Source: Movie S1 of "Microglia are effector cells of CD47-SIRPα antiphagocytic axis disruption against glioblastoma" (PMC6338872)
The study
The authors graft human T387 glioblastoma cells into the brains of immunodeficient (NSG) Ccr2-RFP/wt Cx3cr1-GFP/wt reporter mice, and ask how brain-resident microglia and macrophages from the blood each respond to an antibody against CD47, a surface protein that inhibits phagocytosis.

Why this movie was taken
It is the untreated condition, to be compared with a similar movie of an antibody-treated mouse. It is an in vivo confocal time series of the tumor region in a single plane. Green: microglia (Cx3cr1-GFP); red: macrophages (Ccr2-RFP); blue: blood vessels, labelled with AngioSense 680 dye injected into the tail vein. Tumor cells are not among the listed colors. One panel, with a small overview inset at top right. The printed clock runs from 0:00:00 to about 1:00:18 (h:min:s). Scale bar 70 µm. The treatment is known from the file number and caption, not from any label in the frames.

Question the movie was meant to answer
Where are the green and red cells relative to the vessels and tissue, and what, if anything, do they do over time?

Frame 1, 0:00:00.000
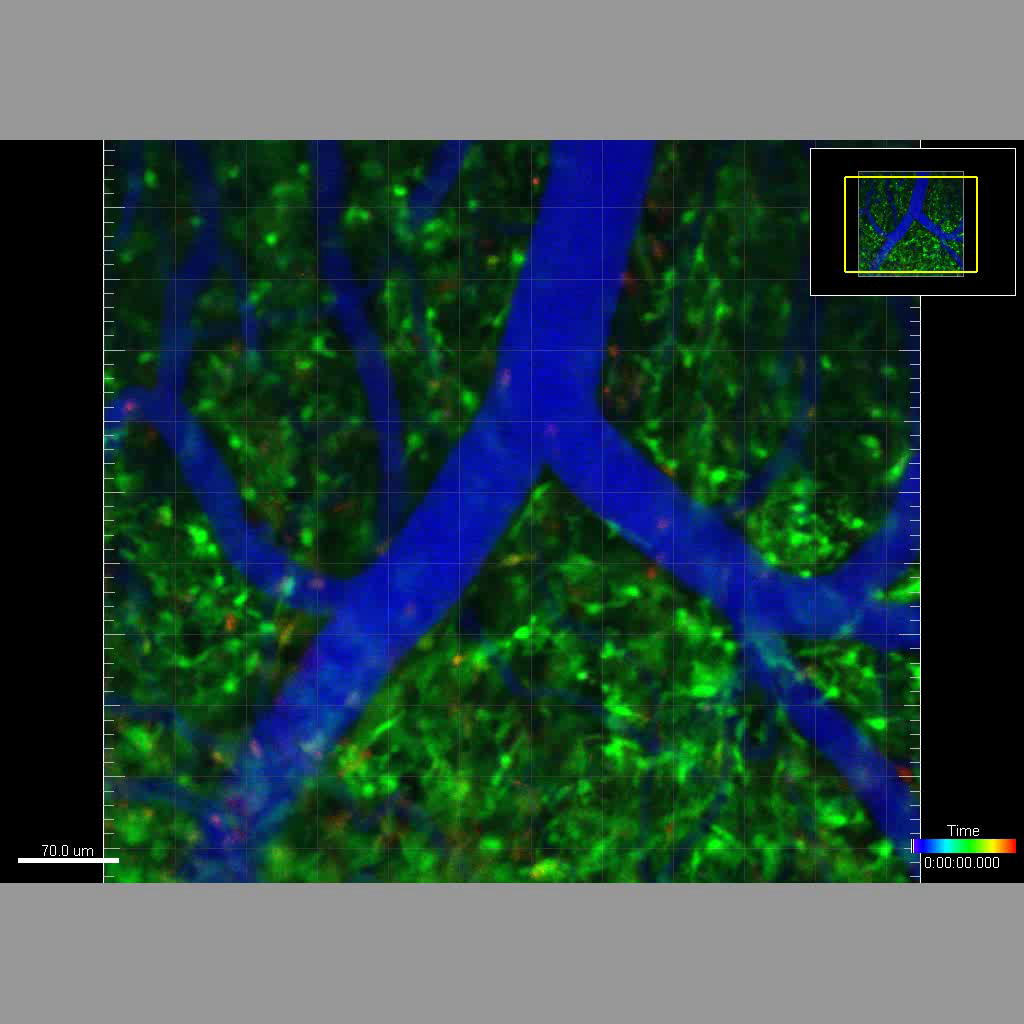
A human glioblastoma is growing in mouse brain among two kinds of phagocyte: resident microglia, which express Cx3cr1-GFP, and macrophages derived from blood monocytes, which express Ccr2-RFP. NSG mice lack T, B and NK cells, so these myeloid cells are the main immune cells left. CD47 on tumor cells normally engages SIRPα on phagocytes and restrains engulfment. This untreated animal shows what both populations do with that brake in place, the baseline for antibody treatment.

Microglia dominate the tissue. GFP-positive cells fill the parenchyma between vessels, densest below the fork of the main vessel and in a cluster beside its side branch. Many look compact or thick and elongated rather than finely branched, which suggests activation, though fine processes may simply be unresolved. Ccr2-RFP cells are few, small and rounded, and many lie along or over vessels, as expected of cells arriving from blood; one plane cannot tell whether they are in the lumen or on the wall. A few cells with both signals may be monocytes maturing into macrophages, or overlapping neighbors. AngioSense fills a trunk roughly 70 µm wide and its branches with clear edges, so there is no obvious gross leakage. Tumor cells are unlabelled, so contact or engulfment cannot be judged, and motility needs later frames.

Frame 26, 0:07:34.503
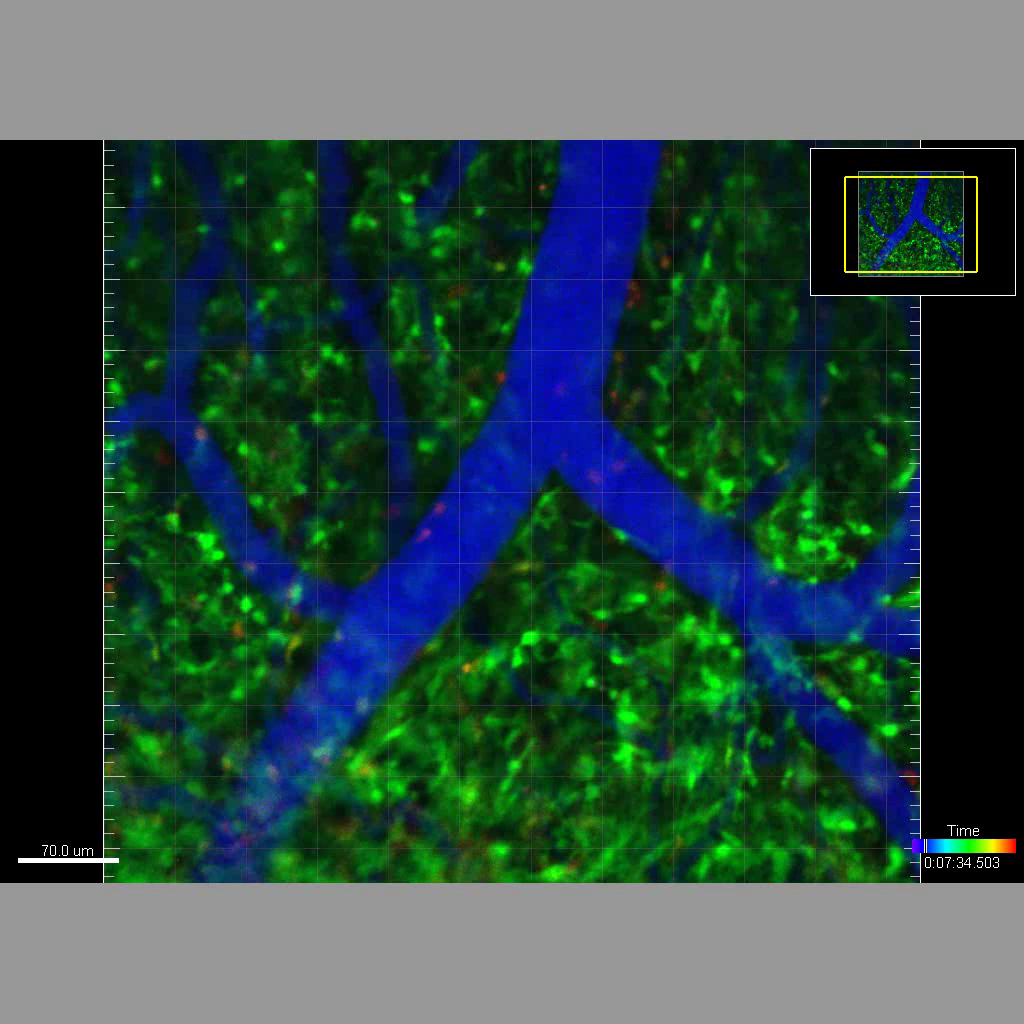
Ccr2-RFP cells are crawling over the vessels, each on its own course, while the microglia stay at their posts. The clearest one, at the far end of the small vessel beside the trunk, advances about 45 µm in 7.5 minutes toward the left limb, after allowing for a small tissue drift. Another starts near that vessel's mouth and travels the opposite way, about 55 µm. Roughly 6-7 µm/min is far slower than blood flow, and passive cells in one vessel would all go the same way, so these are probably monocytes crawling on endothelium by integrin adhesion; travel just outside the wall remains possible. In the right limb, one RFP cell runs about 65 µm toward the fork (8-9 µm/min), while a second appears at the trunk-side wall after about 2 minutes and then moves inward across the vessel. Two newly seen ones lie in the left limb. None visibly crosses from vessel into tumor.

The GFP-positive microglia, and the cell with both signals below the fork, keep their relative positions, as expected of resident surveillance without migration. A branched GFP cell with fine processes becomes clearer just beneath the fork. A slight focus shift could reveal it, so it does not show new process growth, but it confirms that not all microglia here are compact.

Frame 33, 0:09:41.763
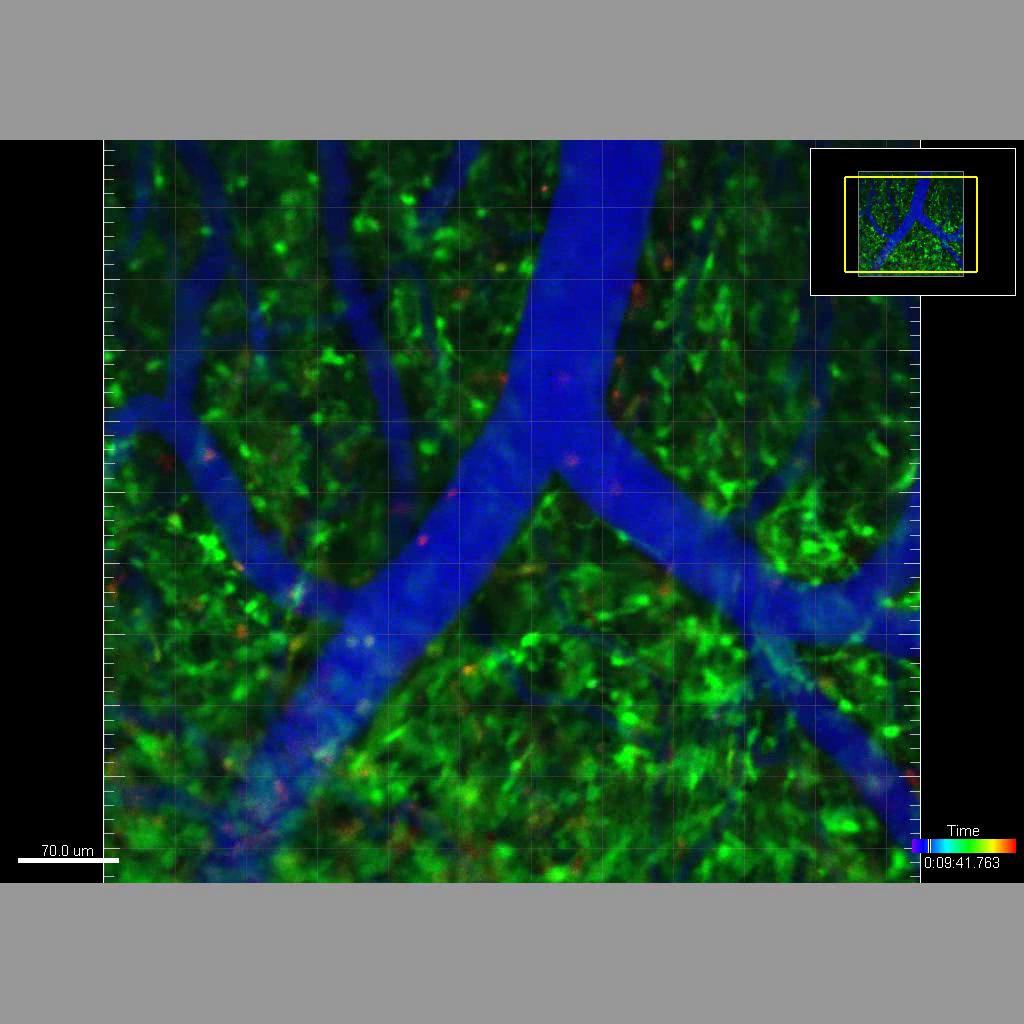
Blood-derived cells keep crawling independently on the vessel walls. The Ccr2-RFP cell in the small side vessel advances another 14 µm or so, holding its 6-7 µm/min pace. In the left limb, the two RFP cells separate: one moves toward the fork at about 6 µm/min while the other barely slips the opposite way. Two in the right limb also part, one climbing to the fork at roughly 10 µm/min while its neighbor shifts away from it. Flow would sweep loose cells in one direction, so these mixed paths strengthen the case for adhesion-based crawling. The movement resembles the patrolling of non-classical monocytes, which can run with or against flow (PMC5742122), but those cells are Ccr2-low in other work, so behavior alone does not identify the subset.

Farther down the left limb, a second pale, mixed-signal cell appears beside another, perhaps newly arrested or entering the plane. The RFP cell that was crawling away from the left limb in the side vessel has reached that vessel's margin, but crossing is not resolved. GFP-positive microglia stay in place, with no visible recruitment toward these vessels.

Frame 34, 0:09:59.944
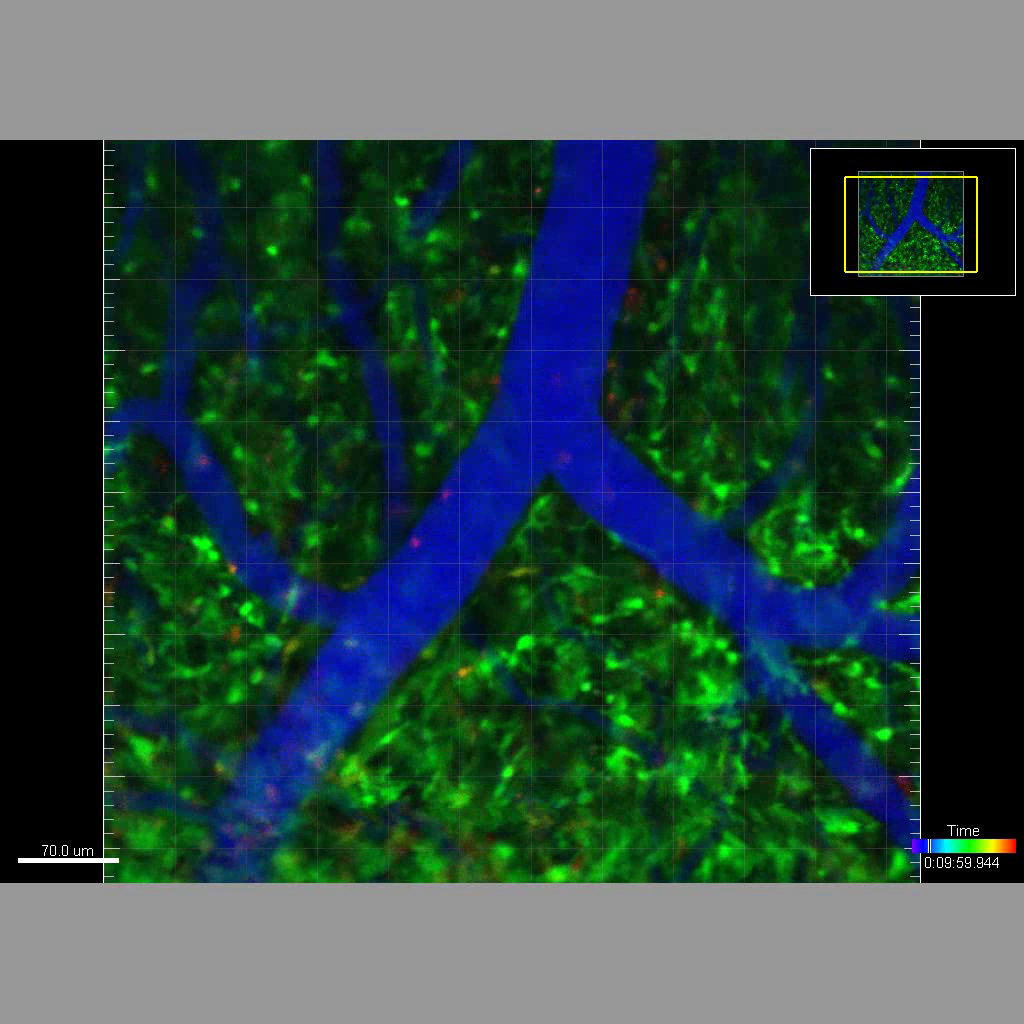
Only 18 seconds pass, too little for much cell migration, and the vessels, microglia and most Ccr2-RFP cells shift together by about 5 µm. That is tissue drift, probably from pulse, breathing or brain movement, not coordinated migration.

After allowing for drift, the RFP cells in the left limb hold their places on the vessel. The cells at the fork and in the side vessel may each have advanced about 3 µm, compatible with their earlier crawling but close to measurement error. Their persistence still argues for adhesion, since flowing blood would have cleared loose cells almost at once.

Farther down the left limb, the mixed-signal pair fades to one faint smear. This weakens the idea that its second member had newly arrested; a slight focus change or a brief stop is as likely. An RFP cell just outside the right limb looks sharper but keeps its position, so this is not extravasation. The GFP-positive microglia show no resolvable rearrangement.

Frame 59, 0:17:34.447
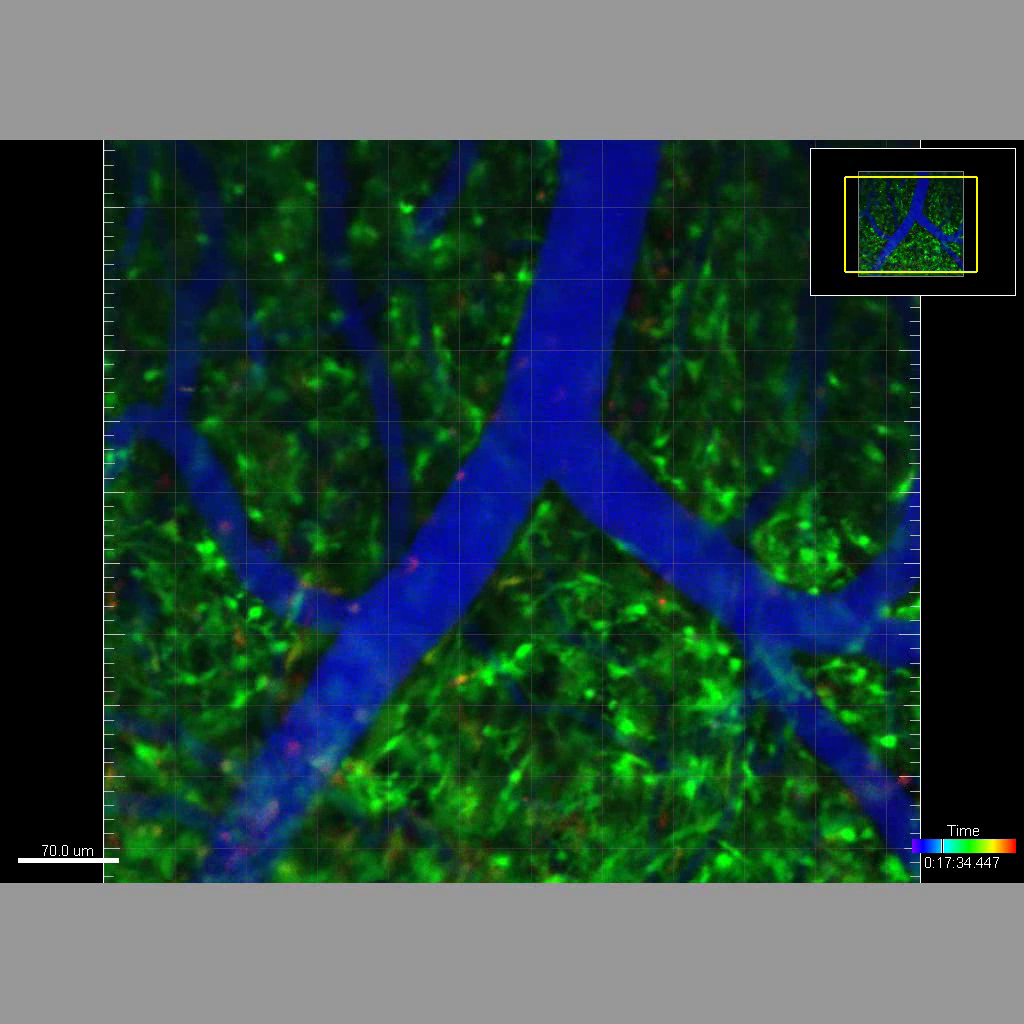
The Ccr2-RFP cells keep crawling along the endothelium, each at its own pace. After allowing for about 5 µm of tissue drift, the side-vessel cell covers another 44 µm or so at nearly 6 µm/min. The fork cell climbs almost 50 µm into the trunk. In the left limb, the two cells keep separating but more slowly, at roughly 2.5 and 1.5 µm/min. Local differences in adhesion or chemokine signals might explain this spread in speed.

In the right limb, an RFP cell moves from mid-vessel to the wall facing the tumor within about 4 minutes, then fades from view. It may have left the plane or begun to cross, but no cell emerges beyond the wall, so extravasation is not shown. Another RFP cell now marks the mouth of the side vessel.

At the edge of the trunk's base, on the side away from the microglia-dense wedge, a compact RFP cell stretches along the wall until it is about 20 µm long. An RFP spot, probably the same cell's body, then lies about 20 µm farther toward the left limb. Polarizing and sliding along the vessel's edge would look like this, though its middle stage is faint.

The RFP cell outside the right limb and the mixed-signal cell below the fork only drift with the tissue. GFP-positive microglia likewise keep their territories and do not gather where RFP cells pass.

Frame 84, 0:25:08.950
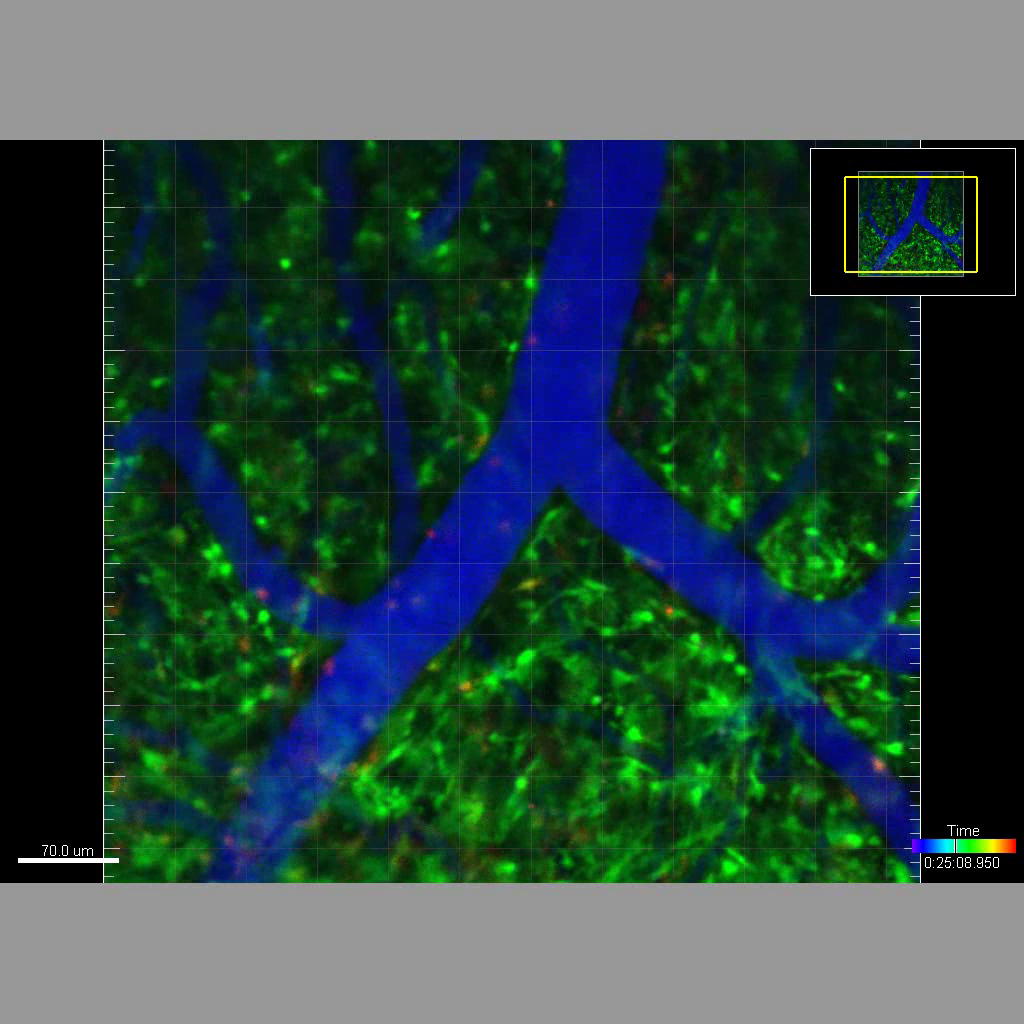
Traffic of Ccr2-RFP cells now runs mostly one way, from the branches toward the trunk. After subtracting about 7 µm of tissue drift, the two left-limb cells stop separating and crawl toward the fork in parallel at roughly 3.5 µm/min, so the lower one has reversed. A cell farther down that limb climbs about 65 µm, slowing as it goes, and the side-vessel cell appears to hold 6 µm/min. Two others lie in the limb opposite the side vessel's mouth, at least one having crawled out of it.

The converging paths would fit a vein carrying cells downstream, but flow direction is not measured. Rates of µm/min remain far too slow for free transport, and usually for rolling, so adhesion-based crawling still fits best.

One cell goes against this trend. The RFP cell at the vessel's edge near the fork slides about 17 µm along the outer side of the left limb, away from the trunk, and comes to lie slightly beyond the AngioSense edge beside a curved GFP-positive strand. It may be a perivascular macrophage.

An elongated RFP cell appears along the right limb's tumor-facing wall, perhaps the one lost earlier. It stays at the wall, so extravasation remains unshown. GFP-positive microglia and the mixed-signal cell below the fork move only with the tissue.

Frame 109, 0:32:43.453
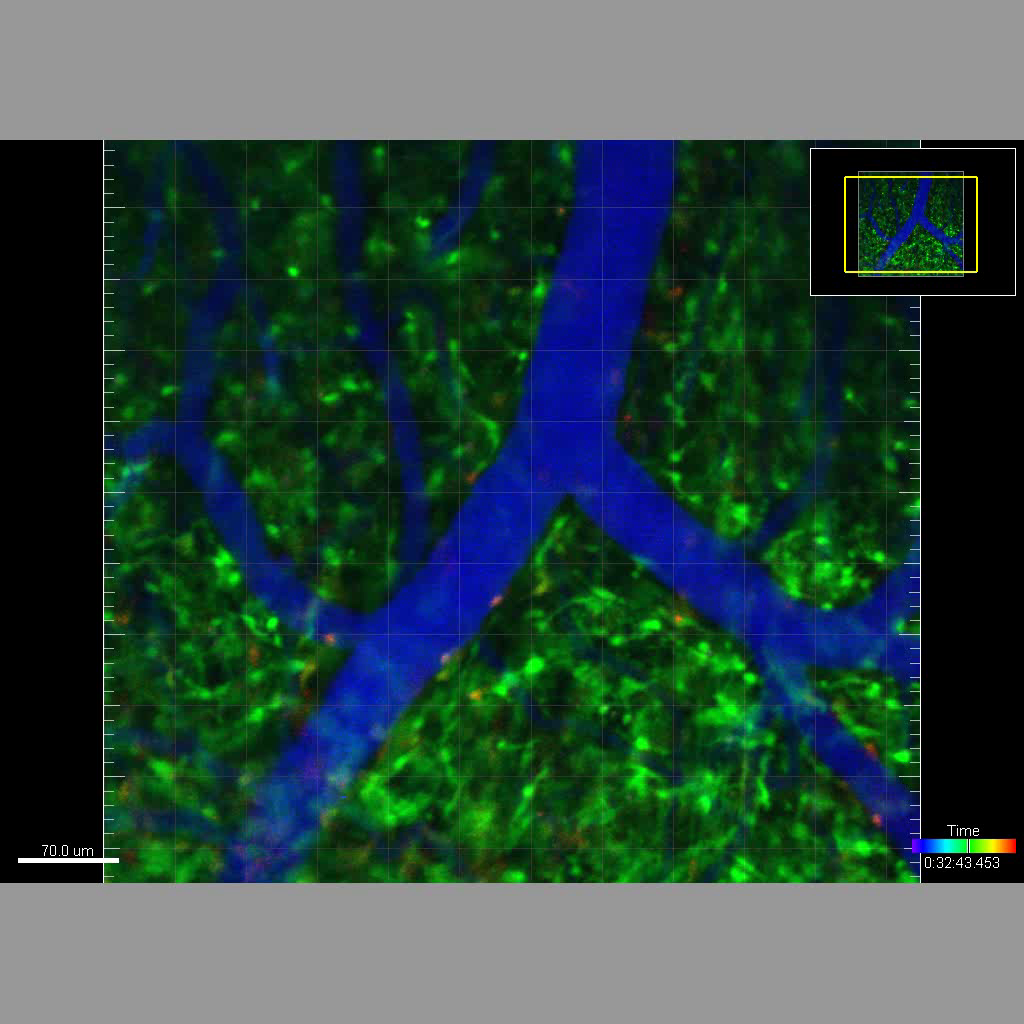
The Ccr2-RFP cells are now searching across the endothelium instead of converging on the trunk. The two that lay opposite the side vessel's mouth cross the left limb together to the wall facing the microglia-dense tissue, moving about 5 µm/min after subtracting roughly 9 µm of drift. A third, nearer the fork, crosses to the same wall and then travels along it away from the trunk at about 6 µm/min. In the right limb, the elongated cell slides roughly 20 µm along its tumor-facing wall, then turns back into the vessel, so it was not leaving. This weakens my one-way, downstream reading. Others still head trunkward, including the next side-vessel cell, which covers about 48 µm to the mouth.

Opposing routes in one vessel require adhesion. Crawling neutrophils elsewhere use Mac-1 on ICAM-1 before site-directed exit (PMC5742122), so a cue at this wall is possible but untested. The cells in the left limb sit at the margin, not clearly beyond it, so they may be poised to cross or merely following the edge.

The RFP cell outside the left limb's other wall moves another 25 µm away from the fork. GFP-positive microglia and the mixed-signal cell below the fork only drift with the tissue, and microglia do not gather at this wall.

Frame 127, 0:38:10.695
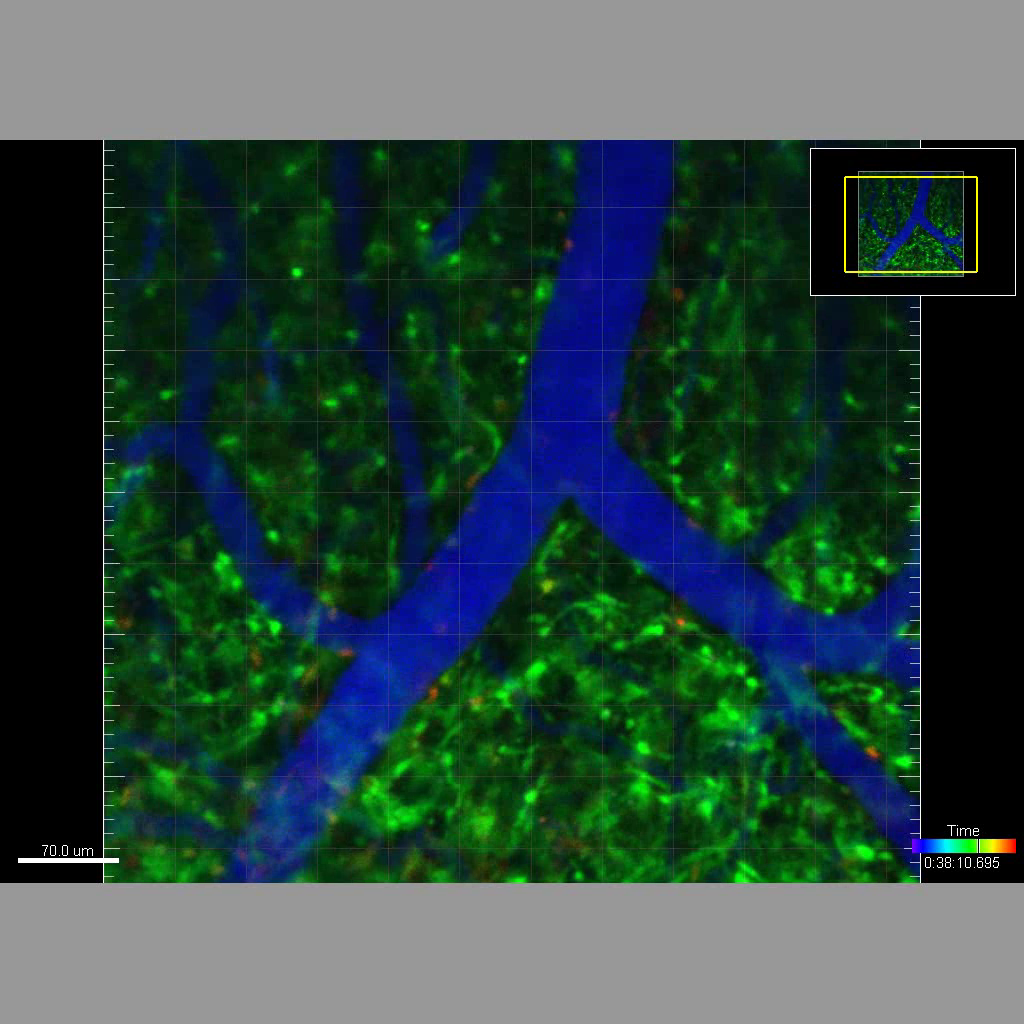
The Ccr2-RFP cells are using the tumor-facing wall as a crawling surface, not visibly as an exit. Of those at the left limb's margin, the upper follows the wall away from the fork, then turns back across the vessel, covering roughly 40 µm in all (7-8 µm/min). The lower creeps nearly 20 µm toward the fork over about 4 minutes, edging slightly inward, then can no longer be followed. In the right limb, the cell that had left the tumor-facing wall completes its crossing to the opposite, trunk-side wall and stays there. These returns make "poised to cross" less likely; the lost cell's fate is open, since leaving the plane and detaching look the same. Cells look dim in mid-vessel and bright at either wall, as expected if they crawl around the vessel's circumference and pass out of focus on its roof or floor.

In the trunk, one RFP cell climbs while another moves about 25 µm the opposite way along the right edge, so direction is still mixed. The cell at the side vessel's mouth moves only about 12 µm, then stalls at the corner for the last 2-3 minutes. Disturbed flow or stronger integrin adhesion there might hold it. An RFP-bearing cell newly visible lower on the tumor-facing margin may be on either side of the endothelium.

GFP-positive microglia and the mixed-signal cell below the fork shift only with the tissue, so the nearby traffic still draws no visible recruitment.

